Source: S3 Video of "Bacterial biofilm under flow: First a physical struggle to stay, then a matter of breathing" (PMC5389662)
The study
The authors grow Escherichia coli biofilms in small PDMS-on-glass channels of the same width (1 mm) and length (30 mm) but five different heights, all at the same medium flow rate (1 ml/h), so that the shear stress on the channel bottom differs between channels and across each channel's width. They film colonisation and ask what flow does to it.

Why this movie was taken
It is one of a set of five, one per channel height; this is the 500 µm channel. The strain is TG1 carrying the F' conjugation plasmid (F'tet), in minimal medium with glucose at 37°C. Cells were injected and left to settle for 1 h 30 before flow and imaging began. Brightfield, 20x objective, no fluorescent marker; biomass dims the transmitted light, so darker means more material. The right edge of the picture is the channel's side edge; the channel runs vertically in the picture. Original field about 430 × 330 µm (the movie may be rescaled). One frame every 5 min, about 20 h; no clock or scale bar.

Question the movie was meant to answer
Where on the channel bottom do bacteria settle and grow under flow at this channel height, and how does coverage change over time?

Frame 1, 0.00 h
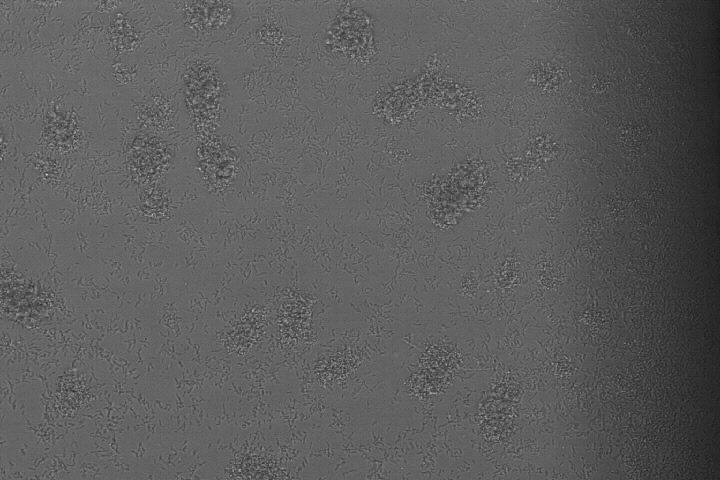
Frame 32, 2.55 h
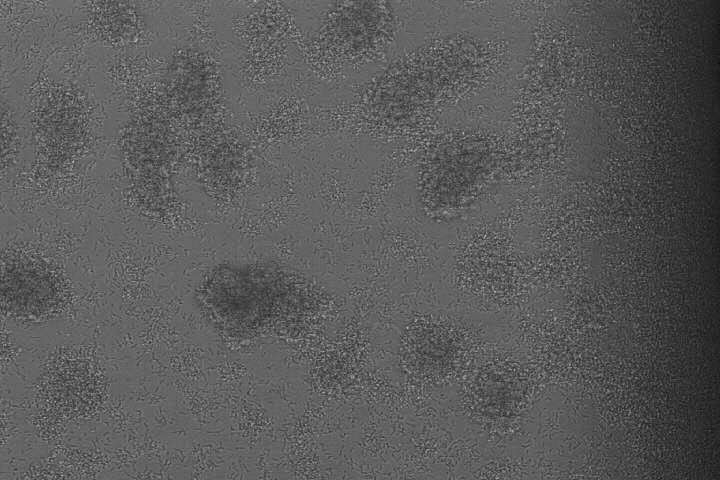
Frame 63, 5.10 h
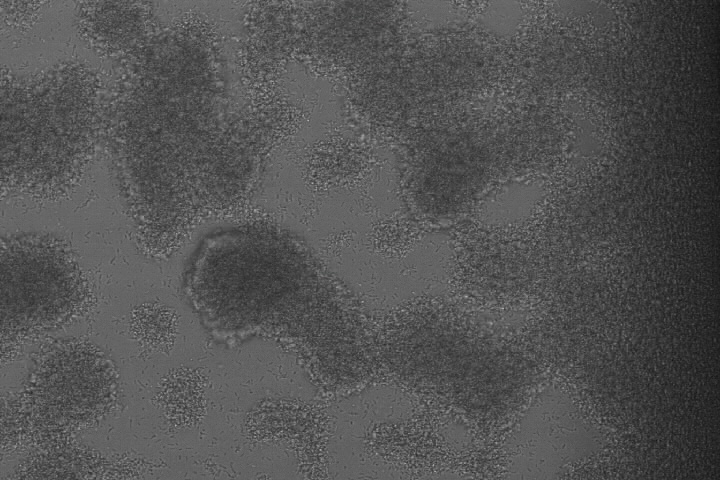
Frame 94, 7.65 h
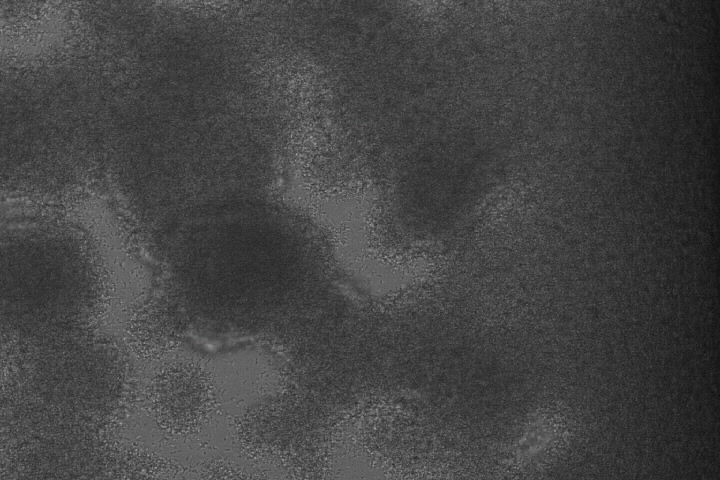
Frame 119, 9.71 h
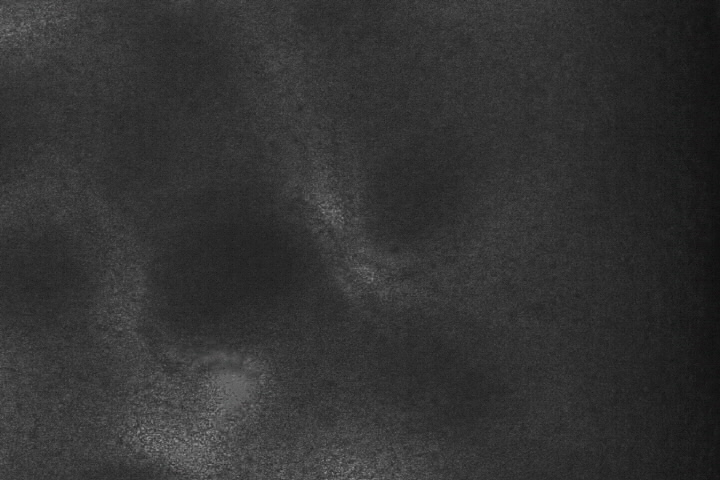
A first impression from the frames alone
An arriving aggregate creeps and stops, apparently carries off a resident clump, then becomes a permanent anchor. Seen: the clump appears near 0.33 h, pauses, moves some 70 µm along the channel between about 0.74 and 1.15 h while changing outline, and stops against a resident pair. The resident it first touched disappears from its place. Afterwards the base stays put and the clump extends mainly downstream. Estimate: for floor shear of about 5 mPa, an aggregate 20 µm in radius feels only tens of piconewtons and would travel roughly 100 µm/s if free. The observed few µm per minute is about a thousand times slower, so adhesion probably limits the motion, through contacts that break and re-form. A single jump within one frame interval followed by a stop cannot be excluded at every step. Inference: an aggregate picked up in transit can seed a dominant site, and its attachment strengthens within about an hour.

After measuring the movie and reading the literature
Drifting bacterial clump seems to uproot a neighbour
In one event in one of five E. coli flow-channel movies, a drifting clump landed on a small settled clump, apparently pulled it off the glass, moved about 70 µm downstream in uneven steps over 25 minutes, stopped on two more clumps and grew into the darkest mass in view.

Limits first. This is one event, in one of five movies, with no label, no fast imaging and no flow step. That a resident clump was carried, and why the traveller stopped, are inferences.

What is seen is clear. Twenty minutes into flow in the 500 µm channel, a dark aggregate lies on a small resident clump at the lower edge of the picture. For twenty minutes the joined body shifts about 15 µm, a creep rather than the pause first reported. Between frames 10 and 11 its tail blurs as if lifted, and the resident's footprint falls to bare-floor texture (208 to 52; bare floor 48), while a control resident is unchanged. The body then moves 113 px, about 70 µm, in 25 min, with steps of 13, 39, 9, 34 and 18 px, and stops on a resident pair. The stage is steady and the motion is with the flow (Fig 2A).

Was the resident carried? Probably (0.8). When its footprint emptied, regional darkness rose by about 2,600, where washing away should have cost about 7,500. But scatter is about 3,000, growth and blur also alter darkness, and part of the resident lay outside the picture. Nor is uprooting the rule: of three residents touched, one left; the other two held the traveller.

Was motion limited by adhesion? A free 20 µm sphere would move about 100 µm/s at the calculated 6-8 mPa; the clump averaged 3 µm/min. It was held nearly all the time, but creep and jump-and-hold cannot be separated. Patch correlation does not settle it, since some stationary residents also correlate poorly.

Afterwards the clump stays, after an early retreat of about 10 px at its trailing edge, and its downstream edge advances. Strengthening with time is not shown. Nor is anchoring general: two other aggregates in this movie left the view.

None of four other movies repeats the uprooting. In the 350 µm channel a resident edge patch relocates about 127 px in one interval, with an 11% fall in darkness.

The paper does not mention moving aggregates in the text read, and Figs 1, 2 and S5 cannot show this event; Fig 4 and the tables were not opened. Rolling microcolonies (PMC6637047), capture by immobilised clumps (PMC5974025) and local dominance of aggregates (PMC4807362) are known. What may be new is one apparent uprooting and absorption of a settled neighbour, so I call it a new case of a known kind.

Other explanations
1. Resident dispersed or washed away alone (0.15). For: no label; darkness budget is only about 2-3 times the scatter. Against: it vanishes in the interval of lift-off while other residents stay.
2. Brief free jumps between full stops, rather than sliding (0.5, compatible with carriage). For: steps of 9-39 px, low correlation at the large ones, the small clump's disappearance, the one-interval move at 350 µm. Against: near-steady creep in frames 6-10.
3. Different immigrants in successive frames (0.05). For: weak correlation at two steps. Against: similar size, darkness and lane in frames 6-12.
4. Stage drift or focus artefact (<0.01). Against: residents fixed.
5. Active migration (0.02). Against: motion is with the flow and abrupt.
6. Later downstream extension is residual sliding of the base (0.3). For: the trailing edge retreats about 10 px at first. Against: the kymograph edge is then stable to frame 63.

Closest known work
Nearest opened: PMC6637047 (passages): S. aureus microcolonies under flow detach and roll downstream; some large ones anchor and others pass through. It cites Rupp, Fux and Stoodley 2005 on rolling migration (PMC1082509, not opened). Same: clumps travelling along the floor. Differs: species, shear of tens of mPa, and no uprooting of a resident in the passages read.
PMC5974025 (passages): Acinetobacter Tol 5 clumps settle from flow and stack behind immobilised clumps. Same: arriving clumps caught by residents. Differs: stacking by a wake vortex; no uprooting in the passages read.
PMC4807362 (passages): P. aeruginosa preformed aggregates dominate locally. Same: an aggregate seeds a dominant mass. Differs: no travel or merger in the passages read.
PMC9307998 and PMC8481357: search openings only.
Left as possibly new: the apparent uprooting and absorption of one settled clump by an immigrant at roughly 6-8 mPa, n = 1. Travel, capture and local dominance are known.

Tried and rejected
Drift check: no confound. Simple segmentation merged clump and pair after frame 12, so the dark core was tracked. Patch correlation could not separate rolling from sliding, because several residents also correlate poorly. Jump detection in frames 1-70 of all five movies: the main list is dominated by this event; 750 µm hits viewed were a few-pixel slip of a resident and darkening at the picture edge; 1 mm hits showed no visible relocation. After frame 60: front growth at 350 µm, a large brightening at its frame 186 and hits at frame 117 at 250 µm, not inspected. A claim of bond strengthening was dropped for lack of any test.

